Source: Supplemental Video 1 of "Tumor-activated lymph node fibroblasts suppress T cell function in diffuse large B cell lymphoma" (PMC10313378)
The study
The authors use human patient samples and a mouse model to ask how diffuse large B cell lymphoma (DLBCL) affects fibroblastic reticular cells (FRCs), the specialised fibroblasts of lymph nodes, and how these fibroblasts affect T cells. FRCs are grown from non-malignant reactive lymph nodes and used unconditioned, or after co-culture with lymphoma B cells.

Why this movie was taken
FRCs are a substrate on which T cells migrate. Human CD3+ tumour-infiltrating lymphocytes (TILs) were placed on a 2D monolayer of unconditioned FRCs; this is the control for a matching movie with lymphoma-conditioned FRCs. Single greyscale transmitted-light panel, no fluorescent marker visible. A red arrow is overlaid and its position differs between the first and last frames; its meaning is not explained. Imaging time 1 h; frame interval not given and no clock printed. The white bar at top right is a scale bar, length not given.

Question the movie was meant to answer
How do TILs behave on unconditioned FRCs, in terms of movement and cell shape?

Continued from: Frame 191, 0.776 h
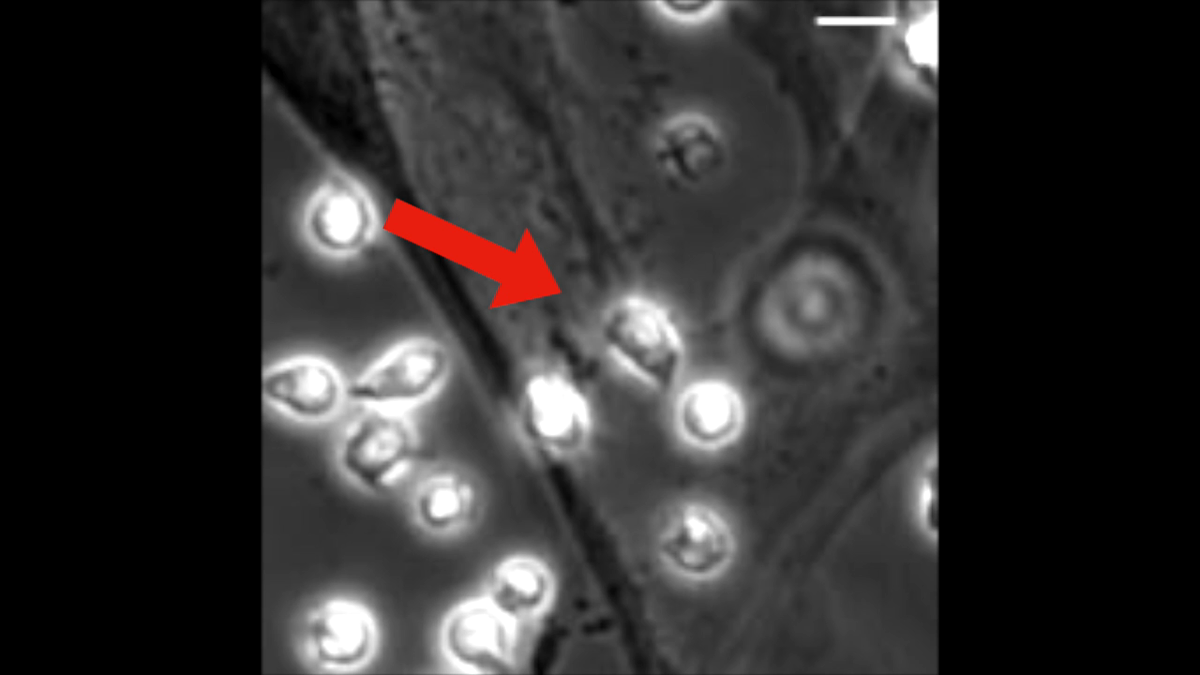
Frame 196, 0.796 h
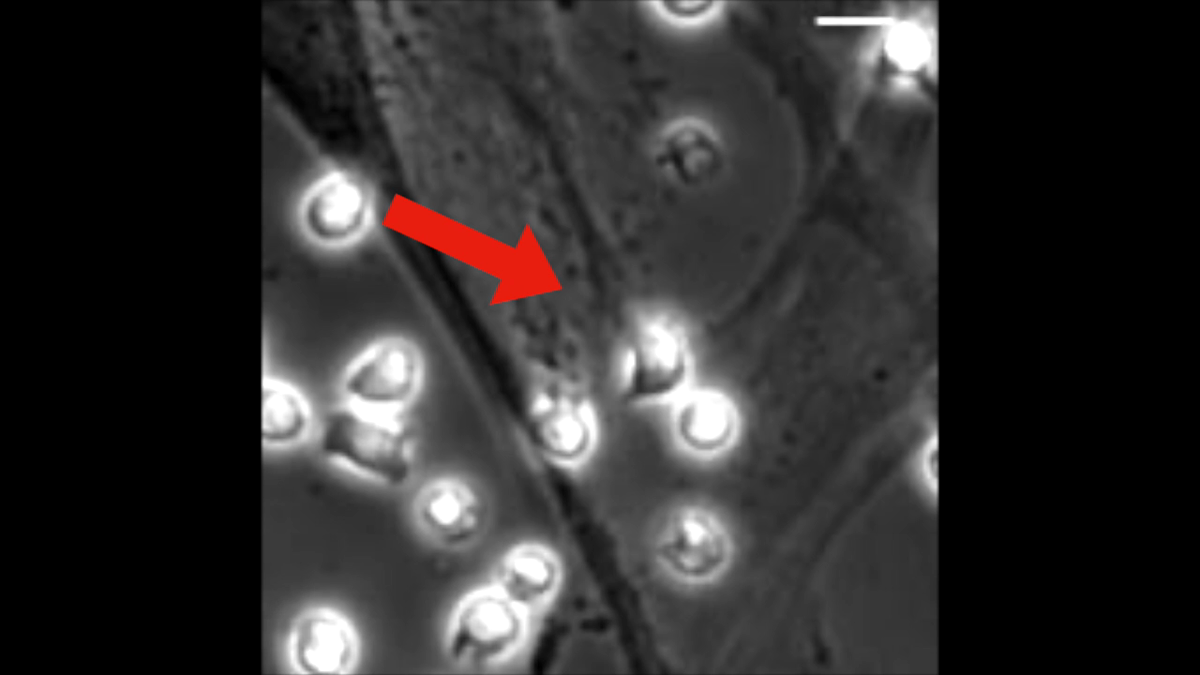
The TILs go on switching between tapered, rounded and spread forms, and letting go of a neighbour does not stop them from meeting it again. On the smooth area, the teardrop-shaped TIL pulls in its tapered end and shifts slightly away from the FRC border, which fits a retracting uropod or process. It now abuts its lower partner, which has gone from compact to broad and angular, with dark, thin corners. Renewed actin-driven spreading probably anchors those corners, though contact alone cannot be shown to trigger it.

On the FRC sheet, the arrow-tracked TIL replaces its pointed tip with a broad, dark, flattened side and closes on the stationary round TIL, which stays unpolarised. The formerly phase-dark TIL edges along the border with small bright lobes behind it, possibly blebs or a contracting rear. All this appears in one step after a held image. The defocused ring disappears at that step, as expected if a floating cell drifted away.

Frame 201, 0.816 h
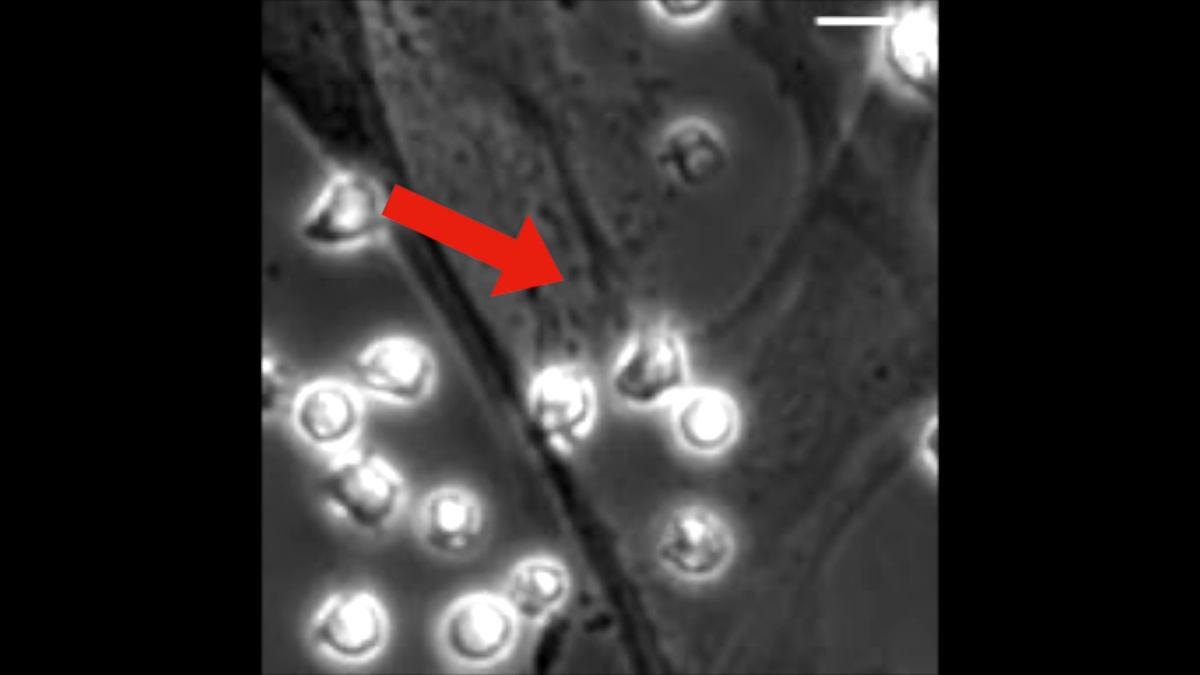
The TILs keep trading partners and reversing direction, so neither contact nor the FRC border fixes their course. On the smooth area, a round TIL enters from the side and now sits between the two that were touching. Its upper neighbour has shifted toward the FRC border, while the lower one has moved away and lost its thin, dark corners. Those corners were therefore short-lived adhesions or protrusions. The newcomer may have wedged the pair apart, but a single step after a held image cannot show whether it caused the separation.

The TIL farther up the border repolarises from round to wedge-shaped, so rounding there was a pause. The formerly phase-dark TIL backs up about half a body length, and its small lobes now lie at the opposite end, again trailing, which favours a contracting, blebbing rear. The arrow-tracked TIL becomes more compact and angular, still against the unpolarised round TIL. The weak-halo TIL holds its place.

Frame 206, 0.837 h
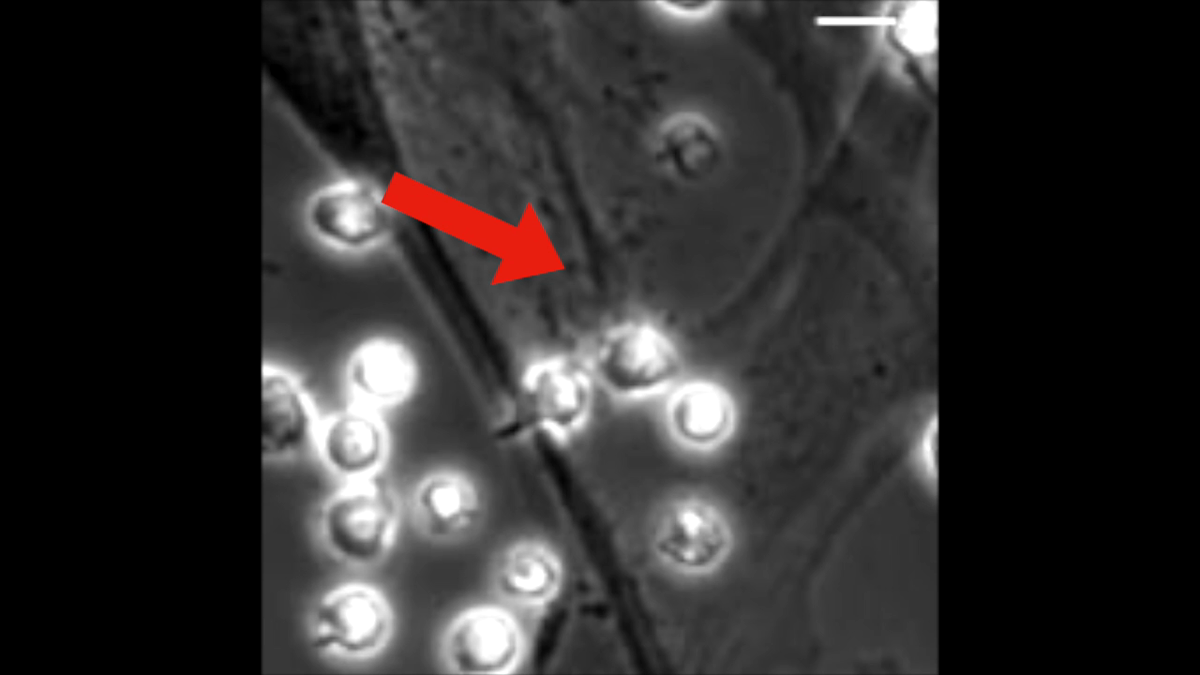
The formerly phase-dark TIL now reaches across the FRC border instead of only moving along it. Its body has shifted little, but a thin, dark process spans the border and ends on the smooth area. The process is probably an actin-driven protrusion probing over or under the FRC edge, though an adhesive foot is possible. It emerges near the lobed end, which weakens my reading of that end as simply a trailing rear.

The arrow-tracked TIL broadens, loses its angular outline and shifts slightly away from the round TIL toward this probing cell, so its contact with the round TIL is loosening.

On the smooth area, the round newcomer moves down between its neighbours, forming a touching chain of three. The upper one has rounded up, and a larger TIL enters beside the chain. A round TIL below puts out a small process without moving appreciably, so protrusion does not always yield migration. The TIL farther up the border rounds again. A single step after a held image hides the order.

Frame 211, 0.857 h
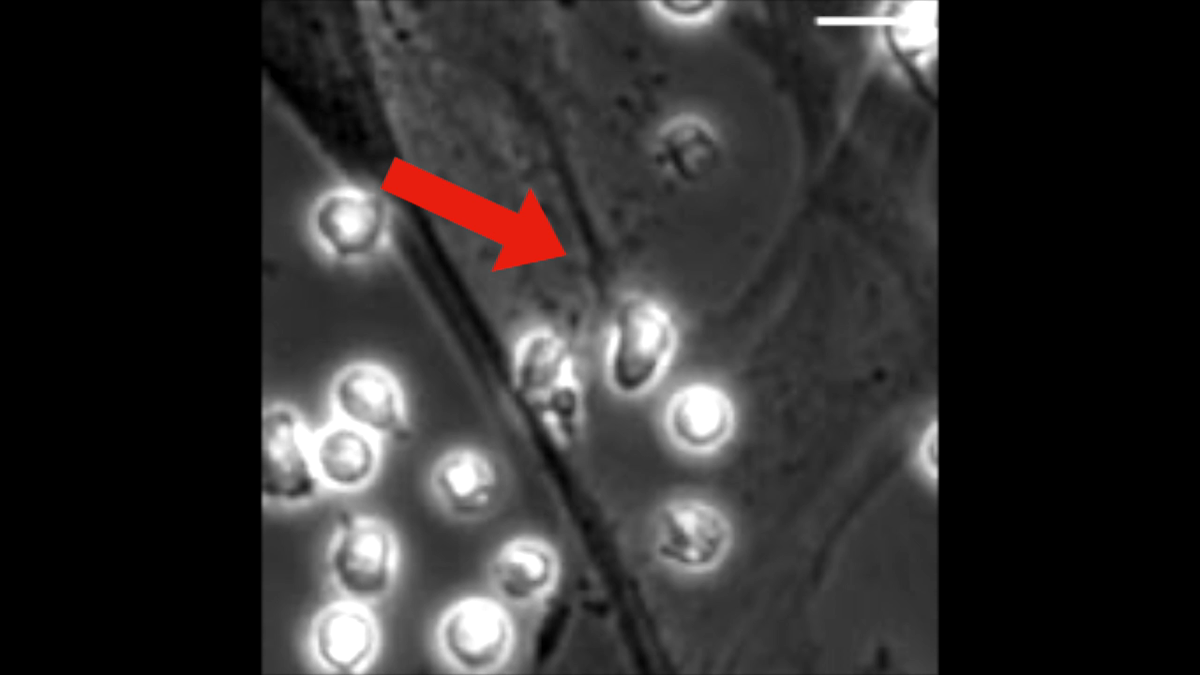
The formerly phase-dark TIL has withdrawn the process that spanned the FRC border and shifted along the border, away from where the process was anchored. It is now elongated and dimmer, so probably flatter, with small dark and bright lobes behind it. This revives the trailing-rear reading that I had weakened: the process may have been an adhesive rear foot that let go, although a failed probe pulled back before the cell turned would look similar.

The arrow-tracked TIL separates from both neighbours and narrows into a bean shape with one dark, flattened side, probably repolarising as it detaches. The round TIL again stays put and unpolarised.

On the smooth area, the chain breaks. Its lower member moves off and elongates, its upper member extends a short point toward the border, and the larger TIL presses against the newcomer. The round TIL below has retracted its small process. The held image again updates in one step, hiding the order.

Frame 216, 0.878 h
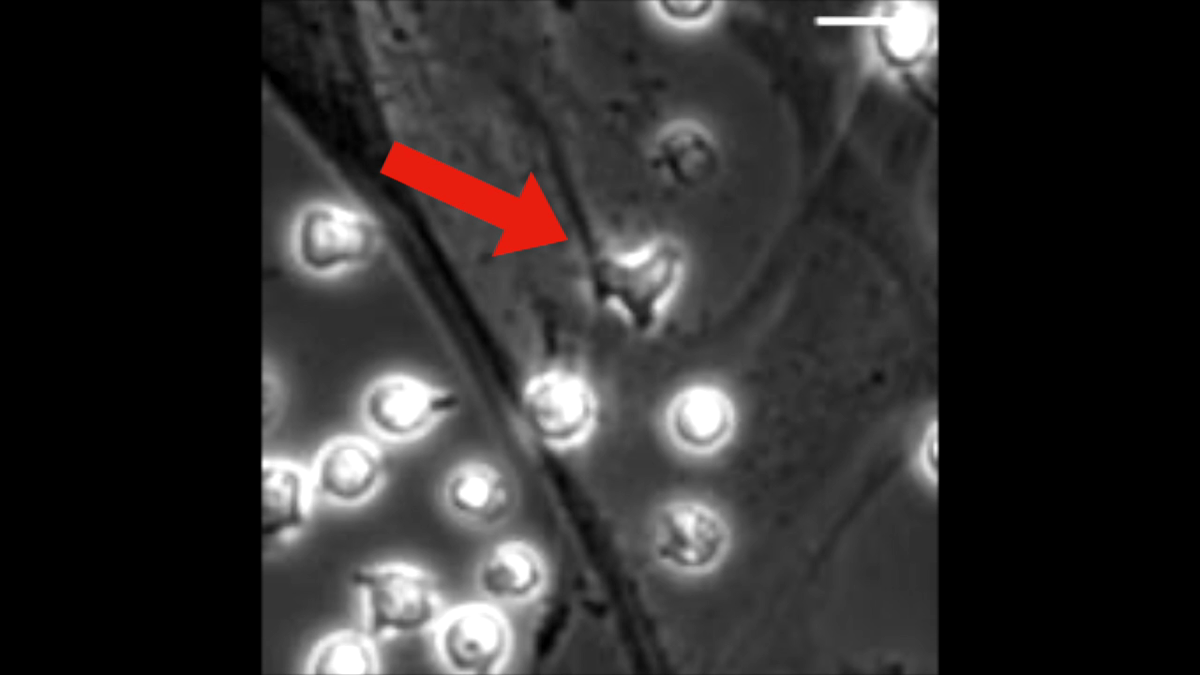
The arrow-tracked TIL has crawled about one body length over the FRC, away from the stationary round TIL. Its smooth bean shape has become flat and angular with several dark points, probably adhesive corners stretched by cortical contraction, so losing its neighbours left it motile.

The formerly phase-dark TIL rounds into a bright, compact cell where its lobes lay. The body therefore moved toward the lobed end, or contracted onto it, and I can no longer call that end a trailing rear. A dark streak lies on the opposite side; dark FRC granules were already in that area, so the streak more probably belongs to the FRC than to a retracting process.

On the smooth area, the upper TIL advances toward the border behind a thin, dark process, suggesting an exploratory protrusion. The larger TIL leaves the newcomer, while the lower one moves on and broadens, its corners pointed. The TIL farther up the border becomes wedge-shaped again, ending another pause. The round TIL remains unpolarised. A single step after a held image hides the order.

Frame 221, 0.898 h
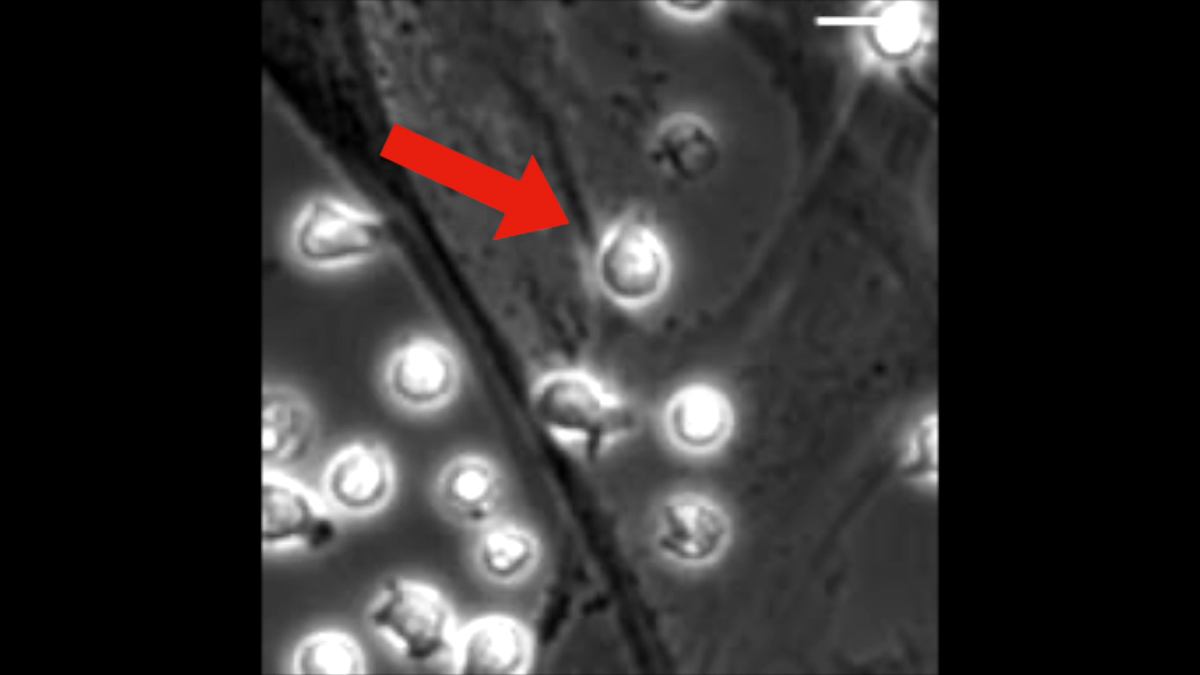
The two TILs on the FRC sheet swap states. The arrow-tracked TIL pulls in its dark points and becomes bright and nearly round, with little net movement and only a faint tuft on the side facing away from its former neighbours. Its spread form was thus another reversible adhesive state. The formerly phase-dark TIL does the opposite, flattening and elongating at the FRC border and sending thin, dark processes toward and beside the unpolarised round TIL, probably actin-driven probes or new adhesive feet. The streak behind it persists in altered, broken form, so it may be FRC texture or a residual retraction fibre.

On the smooth area, the upper TIL has lost its dark process and rounded up about half a body length away, obliquely to where the process pointed, so that process did not clearly set its course. The larger TIL extends a dark knob, and the TIL farther up the border tapers to a point touching the FRC. A single step after a held image hides the order.

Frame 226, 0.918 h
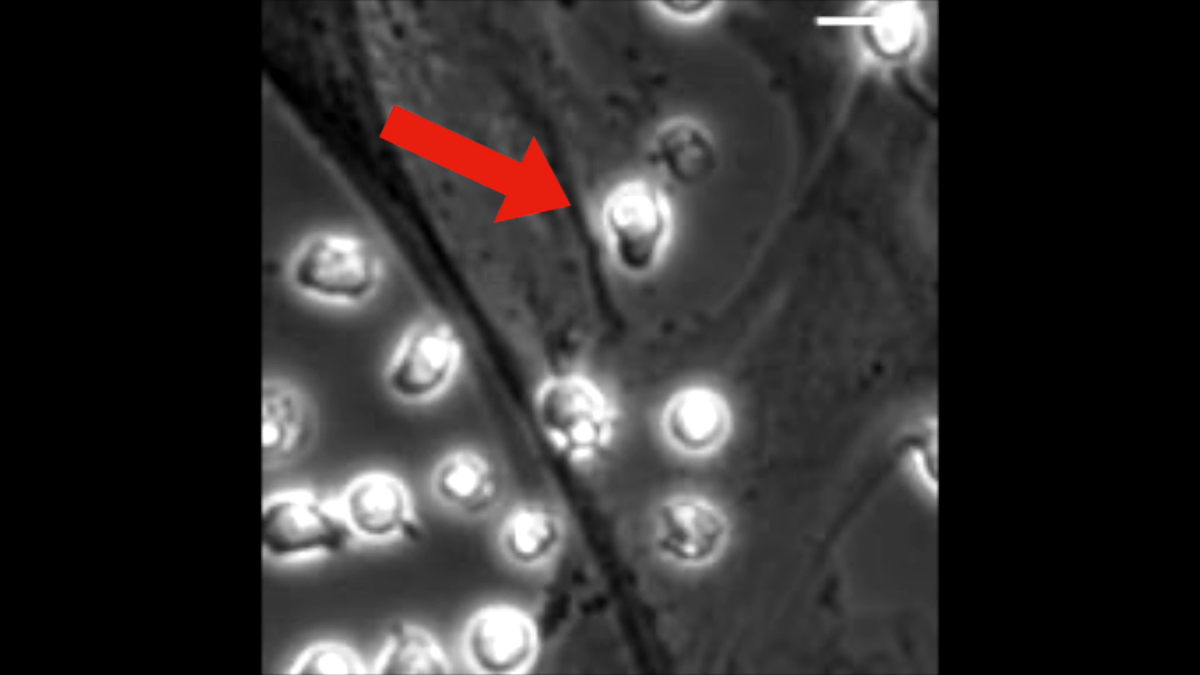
The arrow-tracked TIL leaves its rounded pause and crawls again, now clearly polarised. It has moved roughly half a body length over the FRC toward a flat, dim TIL, with a bright body in front and a dark knob behind, probably a uropod. It moved toward the side that bore the faint tuft, so the tuft may have been an early leading protrusion.

The formerly phase-dark TIL stays at the FRC border but has pulled in its thin processes and rounded up. Small bright lobes cluster on that same side, probably membrane blebs raised by strong cortical contraction. Its probing therefore gave no lasting contact with the round TIL, which remains unpolarised.

On the smooth area, the upper TIL elongates obliquely and edges toward the border, while the TIL farther up loses its pointed contact there and broadens. The larger TIL now touches a round neighbour that bears a short, dark process. A single step after a held image hides the order.

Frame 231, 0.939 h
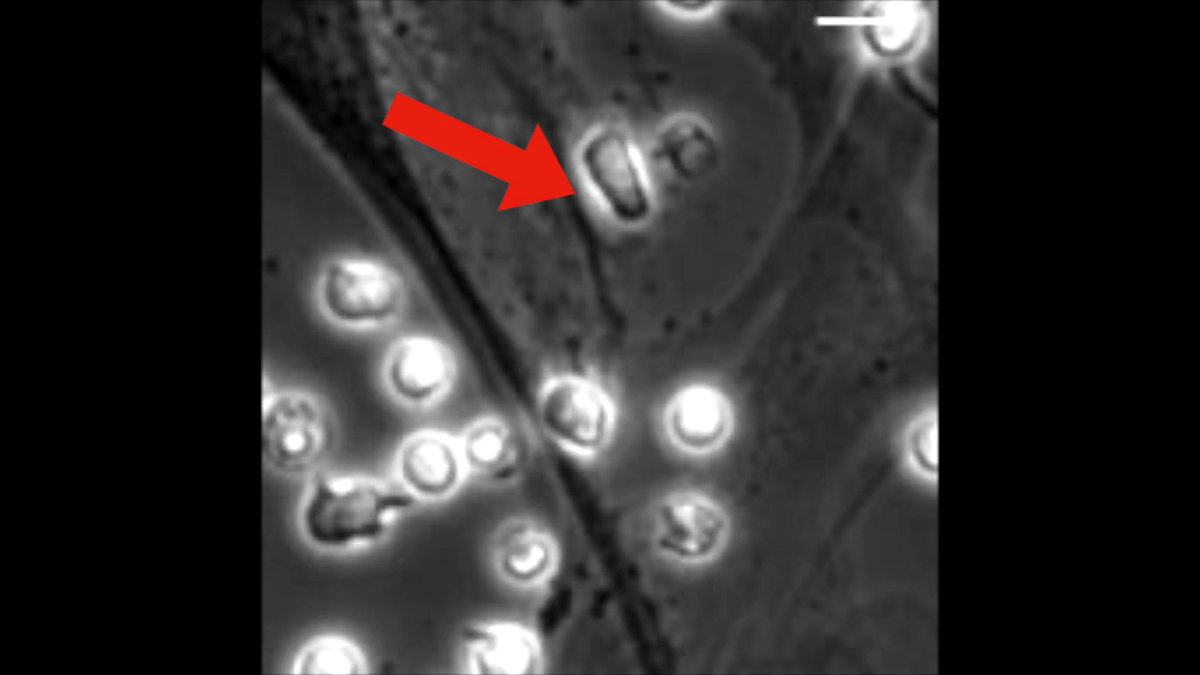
The arrow-tracked TIL keeps crawling in the same direction, so its polarity outlasts the previous step. It advances about two-thirds of a body length over the FRC and passes beside the flat, dim TIL. Its bright body and dark knob have become a long, smooth, dimmer cell with a broad front and narrow dark rear, probably flattening as adhesion spreads and the uropod is drawn in.

The formerly phase-dark TIL loses its cluster of small lobes and becomes a smooth oval at the FRC border. Such rapid disappearance supports the bleb reading, since blebs retract once the actin cortex re-forms beneath them.

On the smooth area, the larger TIL and its round neighbour both move toward the border. The larger cell flattens and points a dark process at its neighbour, perhaps a leading protrusion or a contact tether; the neighbour has lost its own process and now meets a smaller TIL. The upper TIL rounds up. The stationary round TIL remains unpolarised. A single step after a held image hides the order.

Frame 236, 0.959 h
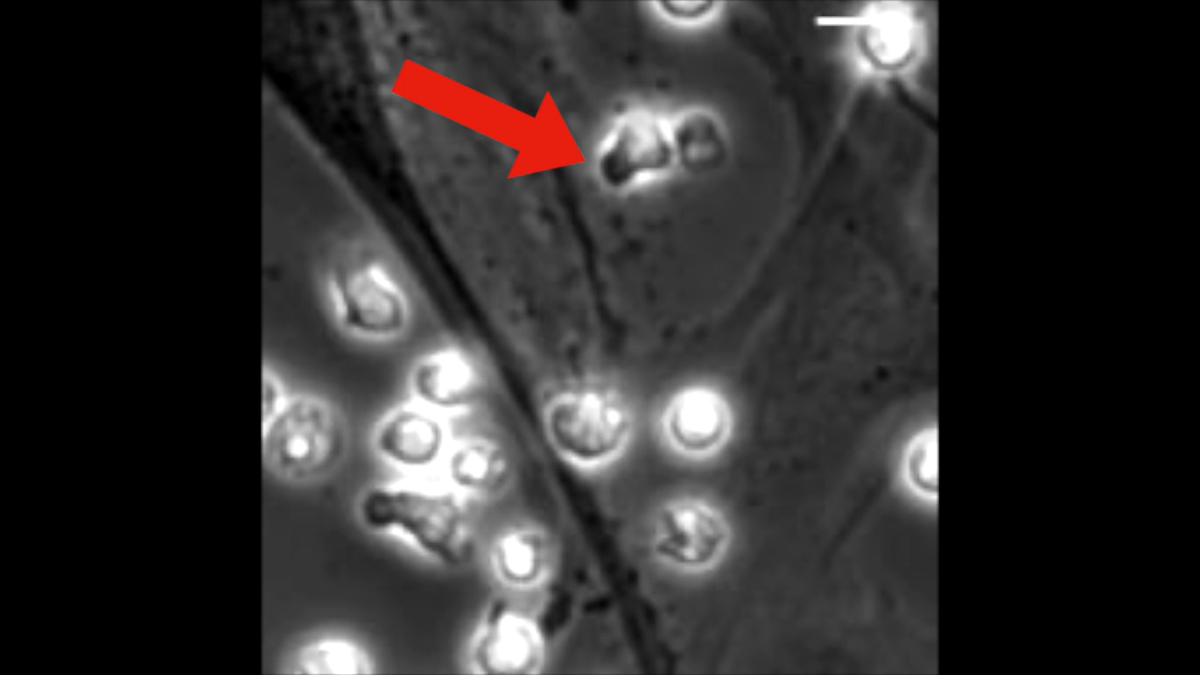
The arrow-tracked TIL meets the flat, dim TIL and turns toward it instead of continuing past. It moves only a fraction of a body length over the FRC, shortens from a long, smooth cell into a bright, angular one, and now touches its neighbour. A dark knob sits on the side facing away from the contact, probably a uropod re-formed as the cell repolarised. The dim TIL becomes more compact but barely moves.

On the smooth area, the larger TIL advances about one body length toward the FRC border, in the direction of its dark process, leaving a dark knob behind. This favours a leading protrusion over a tether. Its former round neighbour moves away and now abuts the upper TIL, which has edged closer to the border.

The formerly phase-dark TIL again bears small lobes, which fits repeated blebbing, while the round TIL stays unpolarised. A single step after a held image hides the order.

